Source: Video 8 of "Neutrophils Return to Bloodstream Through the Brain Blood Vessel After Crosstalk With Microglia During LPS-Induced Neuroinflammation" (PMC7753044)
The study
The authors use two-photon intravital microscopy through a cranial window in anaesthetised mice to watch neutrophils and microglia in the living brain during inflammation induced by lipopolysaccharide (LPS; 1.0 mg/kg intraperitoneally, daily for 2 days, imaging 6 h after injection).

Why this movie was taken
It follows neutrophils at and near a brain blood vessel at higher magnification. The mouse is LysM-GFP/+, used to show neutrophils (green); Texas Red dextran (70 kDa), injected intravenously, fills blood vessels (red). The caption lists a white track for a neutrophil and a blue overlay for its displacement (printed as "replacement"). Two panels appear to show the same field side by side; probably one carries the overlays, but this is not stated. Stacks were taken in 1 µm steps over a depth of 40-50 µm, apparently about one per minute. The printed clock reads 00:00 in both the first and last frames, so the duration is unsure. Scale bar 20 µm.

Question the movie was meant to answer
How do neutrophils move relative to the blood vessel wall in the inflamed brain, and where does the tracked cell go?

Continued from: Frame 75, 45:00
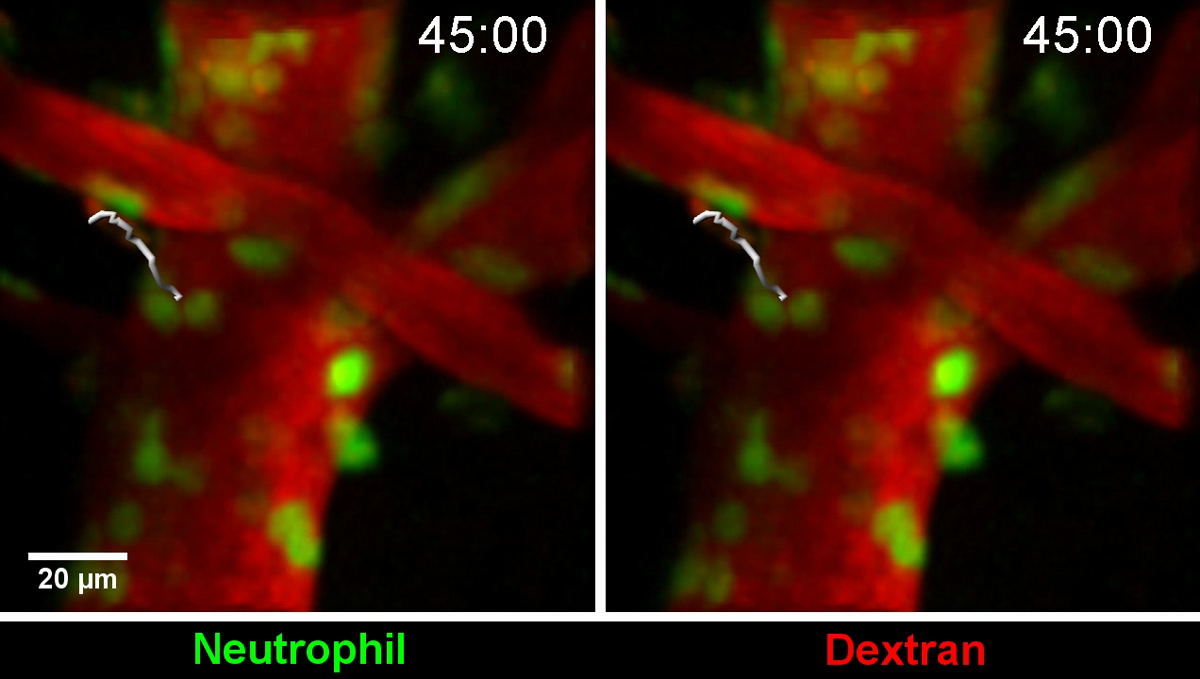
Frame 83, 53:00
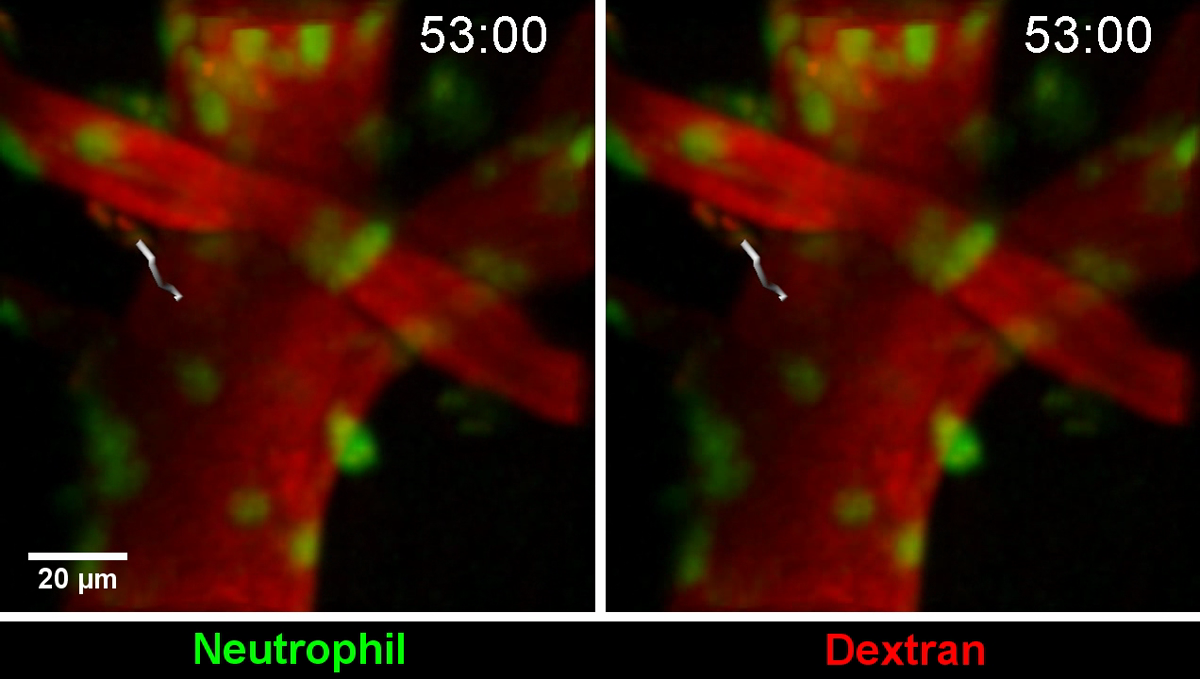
The luminal neutrophils now show most clearly that they steer themselves: from the same stretch of trunk, cells crawl in different directions. The very bright cell beside the stationary perivascular cell leaves that edge and crosses the trunk almost at right angles to its axis, about 30 µm in eight minutes at roughly 3-6 µm/min. It dims on the way, sharply at 49:00, perhaps as it follows the curved wall deeper; its identity is less certain from then. A mid-trunk cell lingers until 48:00, then creeps about 15 µm toward the crossing vessel. Another goes along the trunk at up to 7 µm/min. Drag alone would not spread cells this way, so integrin-anchored traction probably drives them; in flow chambers, neutrophils also crawl both with and against flow (PMC10503216).

The marked neutrophil does not visibly re-emerge; the shortening track is only its displayed history expiring. Faint cells still lie at the trunk's edge beside its end until 48:00 and have gone by 49:00, so re-entry remains inferred. The perivascular cell still straddles the dextran boundary, as it has since the start, so it is not exiting. Dextran stays confined.

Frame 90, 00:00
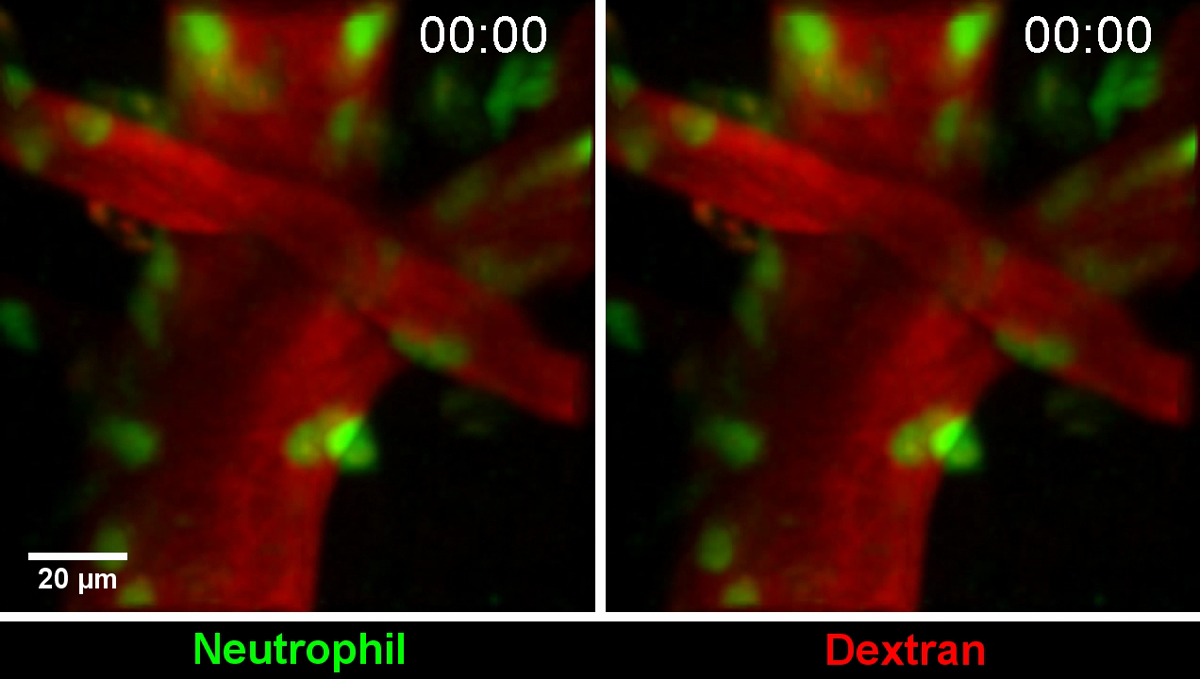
Neutrophils are now gathering where a cell sits fixed at the wall: the stationary perivascular cell has a small luminal cluster against it. A cell from the angle below the crossing vessel crawls about 19 µm along that edge, at 4-7 µm/min, and joins it by 58:00. A third lies against them at 57:00-58:00, and at the end one or two still press on the fixed cell's luminal side, their outlines overlapping it. An adhesive endothelial patch could explain this, or attractants from the fixed cell: in a cell model of brain venules, macrophage signals raise neutrophil chemokines in pericytes (PMC9371542). LTB4 released by the neutrophils themselves, as in swarms (PMC7372224), is another guess. No clustered neutrophil is seen to exit.

From 58:00 a bright neutrophil moves beyond the dextran-filled lumens, speeding from about 6 to 12 µm/min and becoming lobed, probably protruding into tissue, though an unfilled capillary remains possible. Another lies stretched beside the two-channel body, along the marked cell's former route, but its side of the wall is unresolved.

The final 00:00 is the clock rolling over after 59:00, so the record spans about an hour. Re-entry of the marked neutrophil remains inferred, and dextran stays confined.

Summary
In this LPS-inflamed brain, vessel walls hold neutrophils by reversible adhesion. Between 00:00 and 20:00, cells on the trunk pause, crawl (mostly 3-10 µm/min, occasionally faster) and let go. Shared direction suggests flow bias; by 30:00-53:00, opposing and transverse paths point to active traction, which integrins probably anchor. The number of neutrophils over the vessels fluctuates from minute to minute without a clear lasting rise.

One marked neutrophil, apparently already outside the vessels, enters view at 20:00 and follows the crossing vessel at about 4 µm/min. It pauses on a stationary two-channel body around 28:00, resumes, passes over the trunk's edge between 34:00 and 38:00 and is lost by 40:00. A second neutrophil apparently runs the same route at 36:00-39:00. In the last minutes, other neutrophils cluster beside a perivascular cell that has stayed fixed at the trunk's edge, half outside the dextran, since the start. The one luminal cell that crossed to the trunk's far edge by 20:00 held there until about 27:00 and then left its site, with no exit seen. Dextran stays confined throughout the roughly one-hour record.

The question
The movie answers partly. Neutrophils clearly crawl along the wall, pause and detach (00:00-20:00 and 45:00-53:00). The tracked cell moves along the outside of the crossing vessel (20:00-28:00), then toward and over the trunk (28:00-38:00), fading until its marker disappears (34:00-40:00). The most likely reading is reverse transendothelial migration, from perivascular space back into blood. The crossing itself is not resolved: the track ends only about 7 µm inside a dim dextran edge, less than a cell's width. The cell could have passed over or under the vessel. Another cell touched it at 36:00, and faint cells lay near the track's end until 48:00, so the loss of the marker does not prove re-entry. Its original exit from blood was never seen, and an unfilled capillary remains possible at first.

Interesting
First, neutrophils gather beside the fixed cell in the final frames, after shorter contacts at 06:00-07:00 and 31:00-32:00. It may be a perivascular macrophage that makes the nearby endothelium attractive, or a stalled neutrophil. Its immobility is certain, its influence is not. Ly6G and CD206 labelling would identify it; ablating it or blocking the LTB4 receptor would test recruitment.

Second, the marked neutrophil lingers on the two-channel body and then leaves. This could be brief inspection of a dextran-laden macrophage. The contact in projection is clear, its meaning a guess. Single-plane imaging with a macrophage marker, then macrophage depletion, would test whether pauses disappear.

Third, a second neutrophil appears to cover about 35 µm of the marked cell's route in three minutes (36:00-39:00), and a stretched one lies there at the end, suggesting a preferred perivascular path. I am only moderately confident, because at one stack per minute these could be different cells and the side of the wall is unresolved. Labelling basement membrane and endothelial junctions, with depth-resolved tracking of many cells, would show whether paths and crossing sites repeat.

